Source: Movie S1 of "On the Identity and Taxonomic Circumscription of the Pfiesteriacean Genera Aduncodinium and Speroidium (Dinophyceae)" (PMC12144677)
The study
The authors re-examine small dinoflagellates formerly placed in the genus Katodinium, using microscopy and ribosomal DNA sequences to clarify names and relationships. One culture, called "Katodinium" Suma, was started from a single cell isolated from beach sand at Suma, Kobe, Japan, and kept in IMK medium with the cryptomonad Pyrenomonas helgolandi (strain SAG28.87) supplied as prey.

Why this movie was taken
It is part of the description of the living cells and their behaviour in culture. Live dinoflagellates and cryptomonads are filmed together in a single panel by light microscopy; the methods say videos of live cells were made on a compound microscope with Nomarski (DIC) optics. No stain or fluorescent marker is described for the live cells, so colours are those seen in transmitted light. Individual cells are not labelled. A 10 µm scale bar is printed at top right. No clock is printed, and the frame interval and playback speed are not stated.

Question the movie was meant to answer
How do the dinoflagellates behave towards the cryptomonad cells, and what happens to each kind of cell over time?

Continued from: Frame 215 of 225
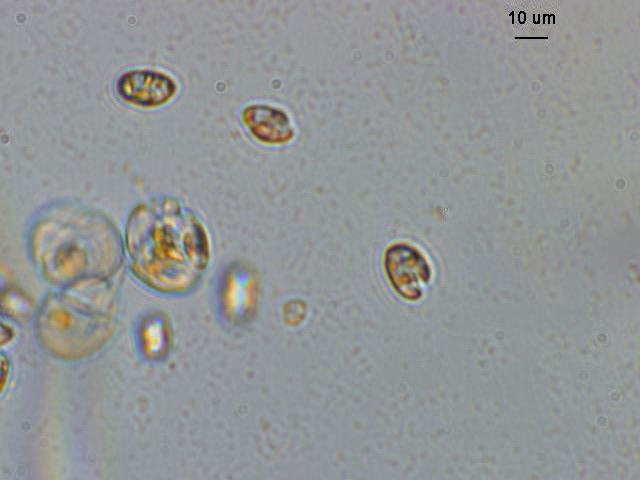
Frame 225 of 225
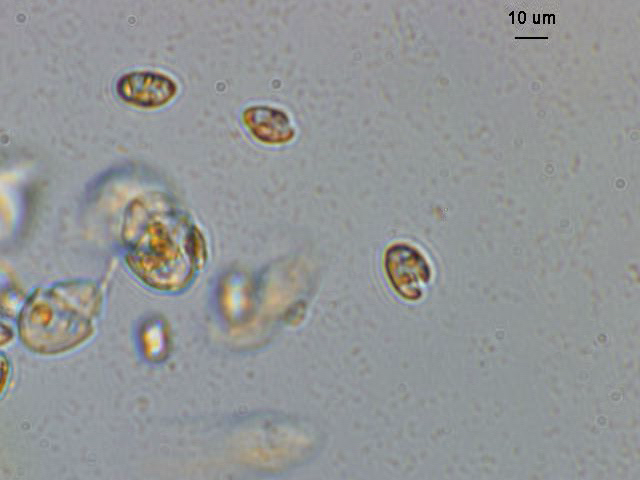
The neighbour beside the first feeder keeps its own peduncle extended toward it, yet the movie ends without showing that it feeds. With this cell back in focus, carrying its compact pigmented inclusion, the straight, pale stalk runs from its smaller half to the feeder's side, and for one or two frames it can be followed back toward the girdle, like the first feeder's tube. As the neighbour backs off about 7 µm, the stalk lengthens to about 10 µm. Its tip then seems to fall short: a gap of a few micrometres opens and nearly closes again in the last frame, so a firm hold is unproven. The feeder narrows briefly, from about 24 to 18 µm, then regains most of its width, which fits rolling better than emptying. No pigment shows in the stalk; cannibalism remains a guess, and the target could be leftover prey.

Other visitors press against the feeder and are replaced. Its beaded strand fades from view, perhaps hidden. Swimmers pass the untethered cryptomonads, which end the movie pigmented and intact. Overall, the dinoflagellates probe widely, but visible emptying was confined to tethered prey, supporting peduncle feeding.

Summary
"Katodinium" Suma feeds on the cryptomonad *Pyrenomonas* by catching single cells and drawing their contents through a peduncle, while its neighbours search. No clock is printed, so times are frame numbers. At frame 1, one dinoflagellate already holds a pigmented cryptomonad on a pale tube running into its smaller half. The prey's pigmented area stays near 65 µm² to about frame 31, within the range of intact cells. It pinches into lobes around 39, when the tube also takes on pigment, falls to about 48 µm² by 45 and 33 µm² by 57–59, and is a pale beaded remnant by 75–103. A second feeder holds its own prey from about frame 16; that prey shortens from 13 to 7–8 µm between 30 and 47, is mainly one globule by 103, and leaves the field with its captor before 159. Another dinoflagellate tows one of a resting pair about 20 µm in frames 30–40. Most visitors leave quickly, but one dinoflagellate settles on the first feeder's flank by about 71 and stays to the end; a stalk links the two from about 158.

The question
The movie answers this partly. The dinoflagellates swim among the cryptomonads, touch many and attack few; a caught cell is held on a peduncle and emptied outside the predator. Frames 1, 30, 45, 59 and 75 show this best, because one prey goes from a single pigmented body to lobes to a pale remnant while intact cells nearby keep their area. Capture is less clear: frames 30–40 show towing on a fine thread, but that prey's fate is lost. Untethered cryptomonads in view stay plump and pigmented to frame 225. The fed dinoflagellate stays quiet. Its pigment must come from prey, since its relatives are colourless heterotrophs with coloured ingestion bodies in the larger half (PMC13498770), and probably includes earlier meals. Vacuole growth, digestion and the fate of remnants are not shown.

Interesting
The prey moves as packets. Lobes and lumps along the tube (frames 39–63) suggest that whole pieces of plastid and cytoplasm pass through an expandable peduncle. I am fairly confident of the lumps, less so of their passage, since none was followed into the cell. High-speed imaging of plastid autofluorescence, with electron microscopy of feeding cells, would test this.

Most contacts do not lead to attack. Visitors touch intact cryptomonads repeatedly yet leave them pigmented, perhaps because they are already fed (several carry inclusions) or respond mainly to leaking prey. The lack of attack is clear; its cause is a guess. Attack rates of starved and fed cells on intact, wounded or extract-soaked prey would separate these.

A dinoflagellate may probe a recently fed one. It stays beside the feeder for about two thirds of the movie, and its stalk, probably a peduncle, reaches the feeder's side repeatedly from frame 158. This could mean theft of leftovers or cannibalism. At frames 222–225 the tip seems to fall short, and the feeder does not clearly shrink, so no transfer is shown. Longer recordings with feeders carrying a cytoplasmic dye would show whether material passes.

